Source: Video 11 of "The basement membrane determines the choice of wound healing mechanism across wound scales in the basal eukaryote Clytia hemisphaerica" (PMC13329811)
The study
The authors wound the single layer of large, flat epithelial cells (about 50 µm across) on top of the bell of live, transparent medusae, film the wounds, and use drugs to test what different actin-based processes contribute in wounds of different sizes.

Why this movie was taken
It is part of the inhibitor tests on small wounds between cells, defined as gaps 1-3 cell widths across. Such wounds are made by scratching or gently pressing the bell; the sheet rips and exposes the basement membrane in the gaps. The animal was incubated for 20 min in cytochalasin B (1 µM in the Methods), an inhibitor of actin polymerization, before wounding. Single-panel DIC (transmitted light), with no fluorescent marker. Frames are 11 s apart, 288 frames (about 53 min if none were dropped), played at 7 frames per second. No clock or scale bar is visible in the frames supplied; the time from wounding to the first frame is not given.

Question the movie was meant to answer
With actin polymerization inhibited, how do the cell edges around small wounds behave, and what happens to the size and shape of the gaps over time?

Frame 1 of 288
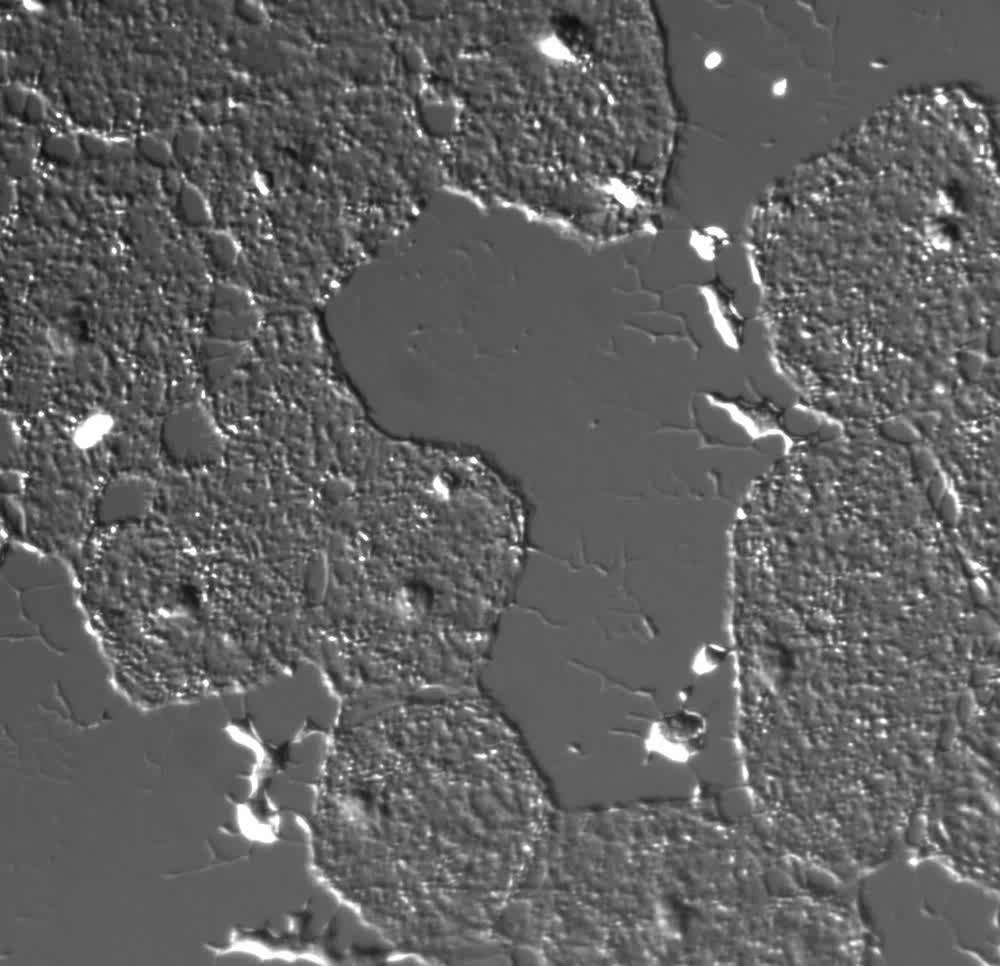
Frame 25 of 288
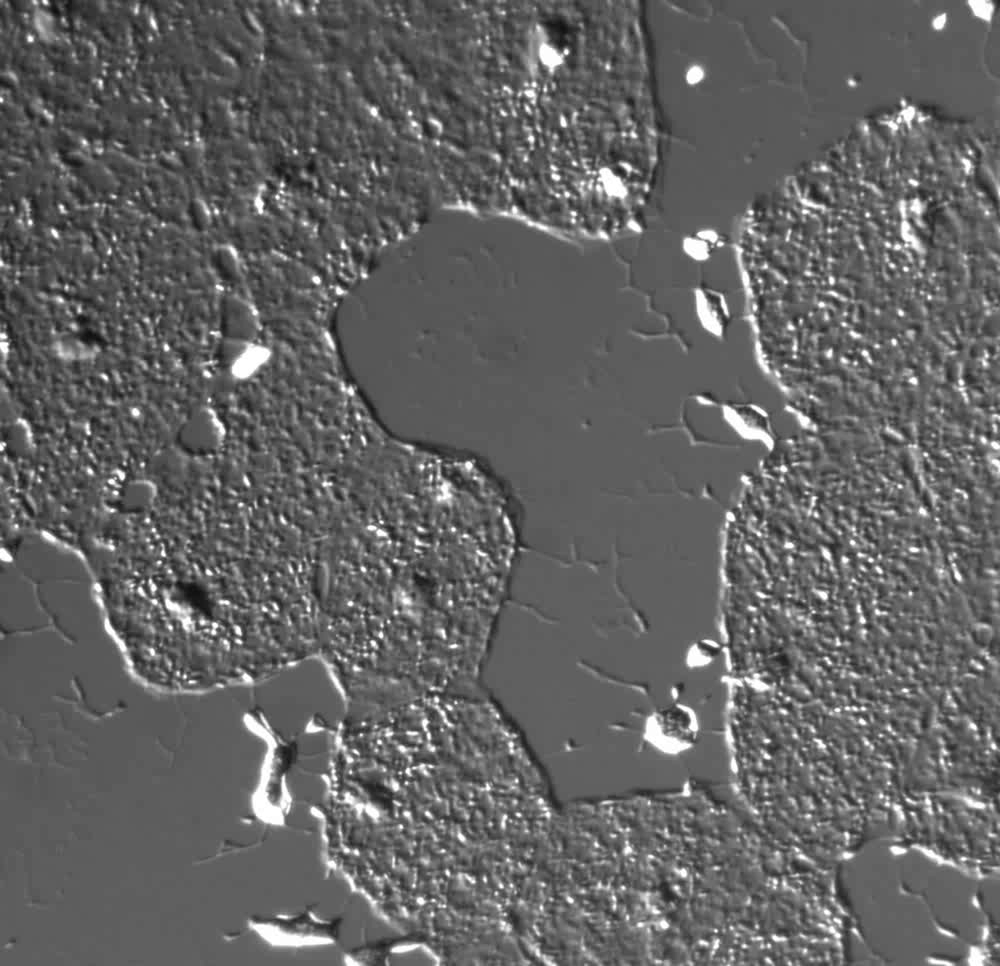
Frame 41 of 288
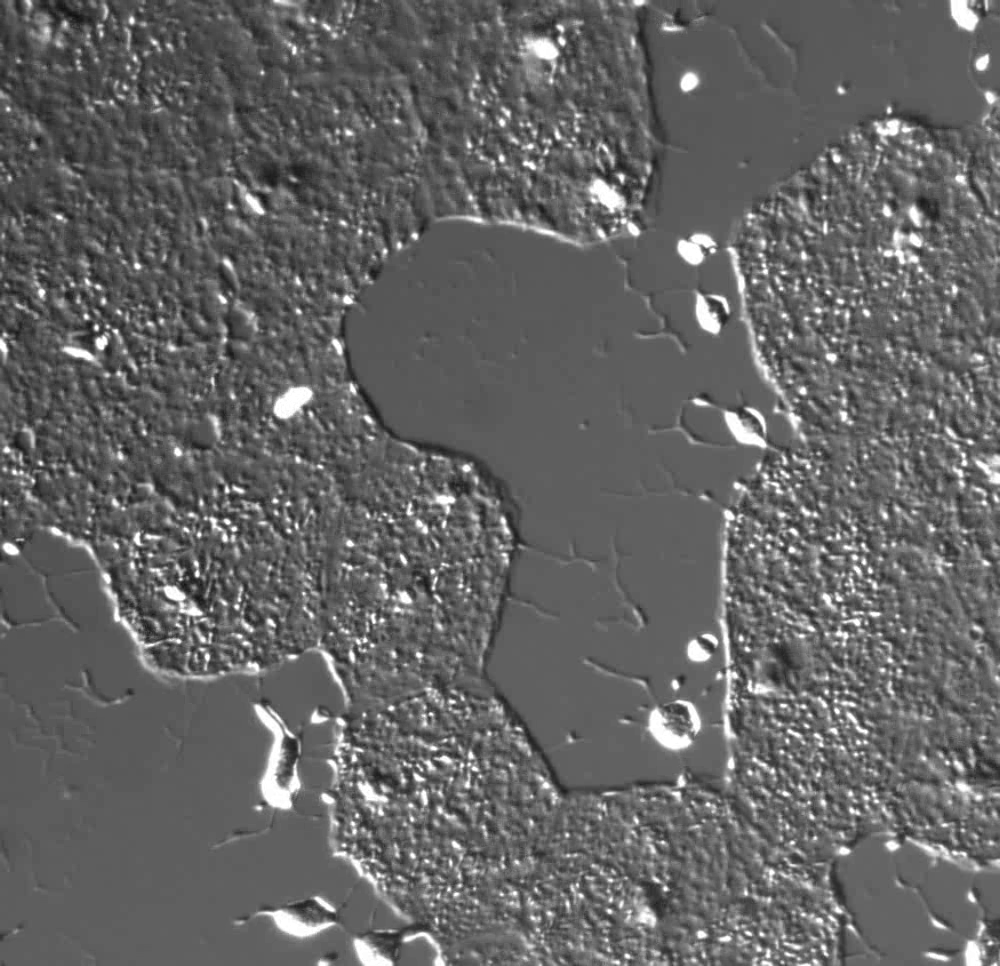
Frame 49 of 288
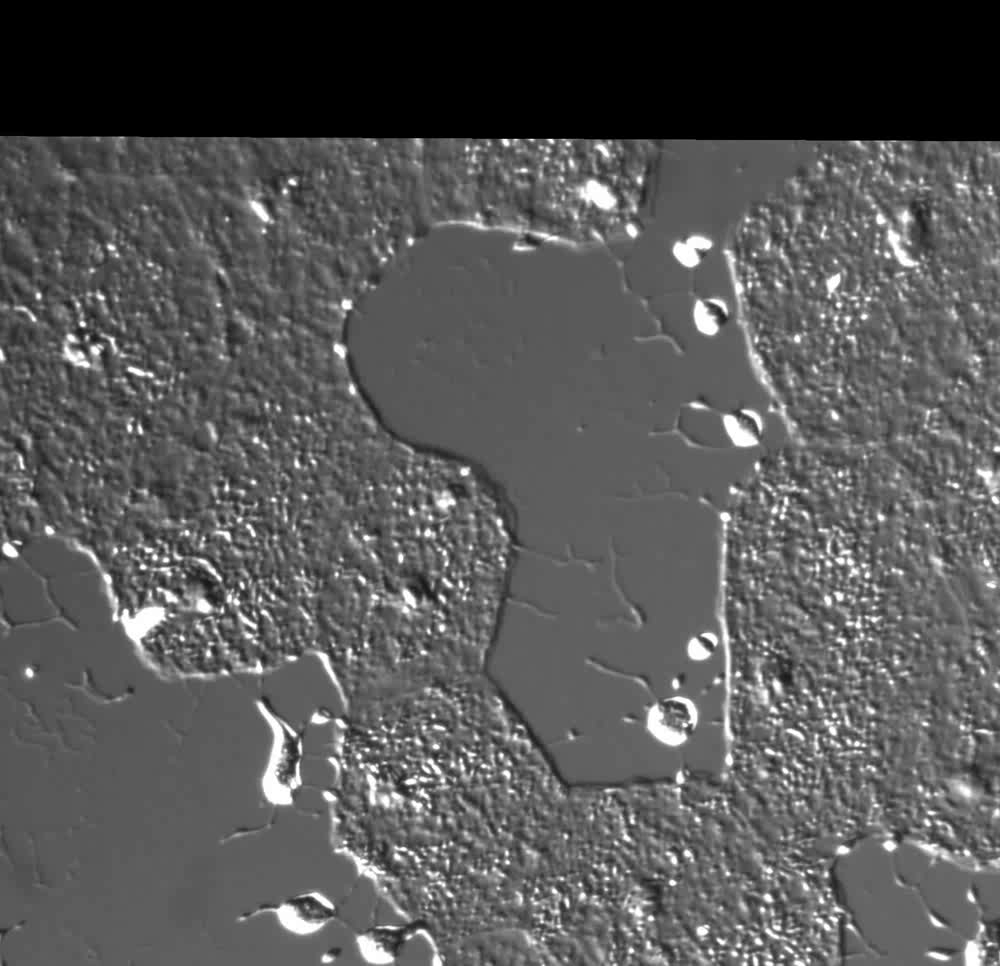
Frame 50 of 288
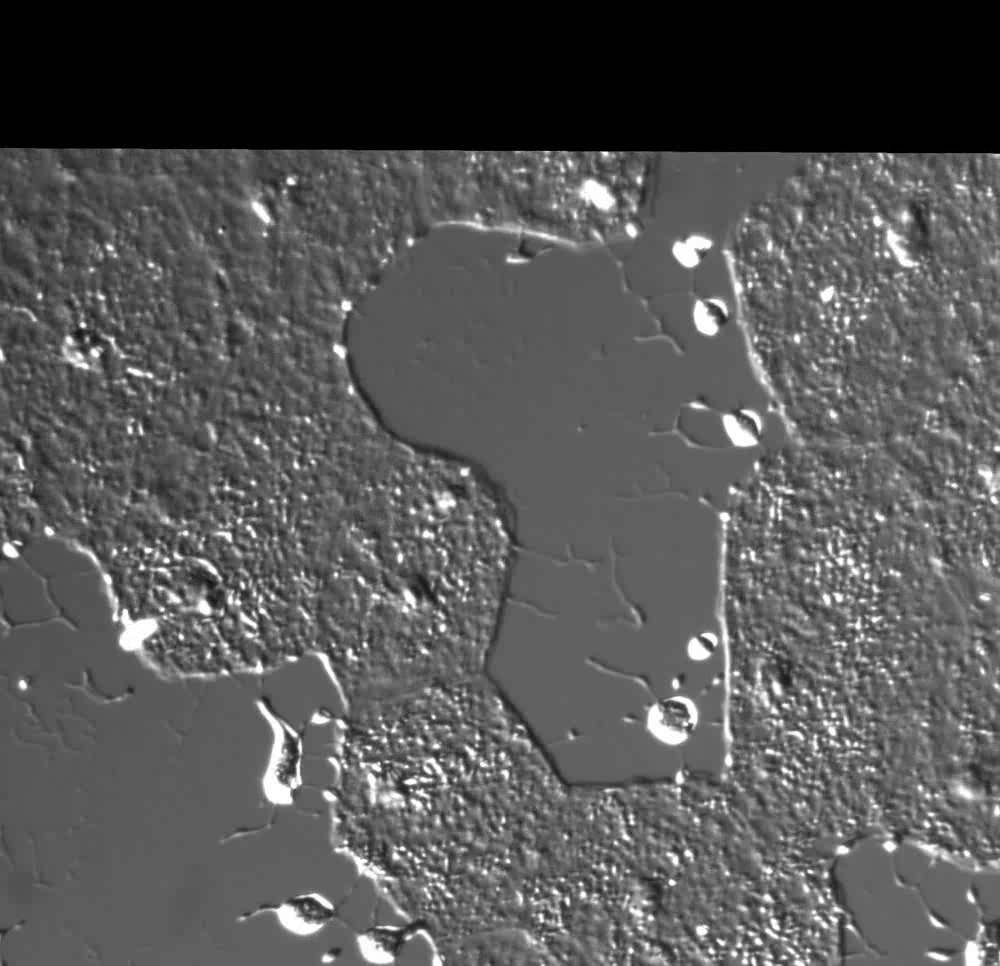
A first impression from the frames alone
Exposed matrix compacts with the sheet and accounts for most of the early gap shrinkage; clear edge advance comes late. Seen: marks on the bare matrix draw together by an estimated 13-20% while the gap loses about a quarter of its length. Most of the compaction falls before about frame 176. Later the gap still loses several percent each way while matrix in its middle barely shrinks. Inference: under cytochalasin B a gap can shrink without edge movement over the matrix, through substrate recoil, bell muscle or pulling by the epithelium. Area-only measurements would then mix substrate deformation with healing and could hide a two-phase response.

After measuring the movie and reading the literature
Jellyfish wound gap shrinks with its floor
In one wound of one jellyfish treated with cytochalasin B, most of the loss of open area over about 53 minutes matched shrinkage of the exposed surface beneath, while the wound edge moved inwards in some places and outwards in others with little net gain; what drives the shrinkage was not tested.

A wound can look smaller because its edge moves in, or because the ground beneath it shrinks. The first reader proposed that here, under cytochalasin B, it is mostly the ground. In the one gap measured that holds, with a correction about the edge. The cause could not be tested.

The bare surface carries dots and streaks, and all 19 chosen could be followed through 288 frames. Most long distances between them fall to 0.80-0.87. The fitted surface area falls to 0.69, or 0.81 in the upper gap alone. Strain is patchy: some short pairs hardly shrink and one lengthens. The traced gap falls to 0.68, with tracing error about 0.03. Carrying the first outline along with the marks predicts 0.69-0.72, or 88-97% of the loss. Compaction is fast early; after frame 176 the middle hardly changes but the lower gap goes on.

The edge also moves, from early on and both ways. Of six positions, left lobe, top and bottom advance 29-40 px, the waist stays, and two on the right retreat 13-18 px, perhaps partly because debris clears. The outline rounds up with little net gain. There is no clean switch to late edge advance.

Scale artefacts are unlikely: strain runs smoothly across the re-centring jump, registration used default SIFT settings, and regions differ. Tilt would shorten one axis. The surrounding sheet converges with the surface until about frame 94 and then stops, on only 16 consistent points.

Other movies tested the sheet, not the bare surface. Cytochalasin B micro-wounds compact by 21% in about three minutes (68 of 80 points); high latrunculin stays at 0.98. But low latrunculin, which spares contractile rings, ends at 1.00, while its gaps shrink by eye. So compaction is not a general account of wounds without lamellipodia, and an actin-based pull is no better supported than passive rebound. Each condition is one animal at unknown time since wounding.

The paper reads falling area, rounding and pinching as contraction and shows outlines of this wound. I found no correction for surface strain in the parts read. The same lab earlier used a mesoglea imperfection as a fixed point, and dye droplets showed jelly moving with constricting wounds in Clytia regeneration. The principle is known; what is new is the split of area loss in this wound. It is a caution: rounding is evidence of edge tension, but area loss alone does not show edge closure.

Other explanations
1. Passive recoil of sheet and mesoglea stretched by wounding or coverslip (about 0.4 as main driver). For: fast early, slowing phase; weak compaction in low LatA; the authors name rebounding mesoglea as a possible cause of micro-wounds. Against: near absence in high LatA, unless rebound was already over; lower gap still compacts late.
2. Epithelial actomyosin pulling on the matrix (about 0.35). For and against as above.
3. Bell-muscle tone (about 0.1 as main driver). Exumbrellar cells are called non-contractile. Not tested.
4. Tilt or doming (about 0.08). Against: both axes shrink (0.88 and 0.79). No z-stack; focus judged by eye only.
5. Registration or magnification (about 0.03). Against: Methods give Linear Stack Alignment with SIFT, default settings; that the default is rigid is established knowledge, not checked here. Strain is continuous across the re-centring jump at frames 50-51 and differs by region.
6. Marks are cell remnants relaxing, not matrix (about 0.12 as main cause). For: st620 swings near debris that leaves at frames 92-96, and short pairs disagree. Against: isolated dots and the upper-left pattern keep their layout.
7. Edge closure over a fixed matrix as the whole story in this gap: excluded if the marks are matrix.

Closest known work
PMC7524552 (passages opened), nearest: in regenerating Clytia, DiI droplets in the mesoglea show it is rearranged near the wound during actomyosin-driven constriction, distal mesoglea unaffected. Same: the jelly deforms with a closing wound. Differs: cut bells over hours, no small epithelial gap, no cytochalasin, no split of area loss.
PMC5735930 (passages opened): same lab, exumbrellar wounds; uses a mesoglea imperfection as a fixed reference and shows myosin-dependent contraction. Differs: no matrix strain.
Abstracts only: PMC4309897 and PMC4510701 (actomyosin gap closure and geometry in vitro), PMC4799373 (collagen-gap closure begins with whole-tissue deformation); PMC9302511 (review of moving matrices, including hydra).
Left as new: the split of area loss into surface compaction and edge movement, for one small Clytia wound under cytochalasin B.

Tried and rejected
Automatic gap mask: debris flips in and out of it; replaced by hand traces. First sheet grid (23 points, area factor 0.79, weak correlations) replaced by a consistency-filtered run (16 points, 0.82). First multi-movie sheet run returned nothing. Sensor-dust scale check: spots seen, no usable pair measured. Marks st620, st640, st660, st700 and st711 dropped from the final fit. S12 (7 tracks) and the first S9 fit (10 tracks) not relied on. Possible matrix wrinkles in low-LatA gaps: seen by eye only. Dropped after checking: the claim that the driver is actin-dependent, and the claim for small wounds in general.

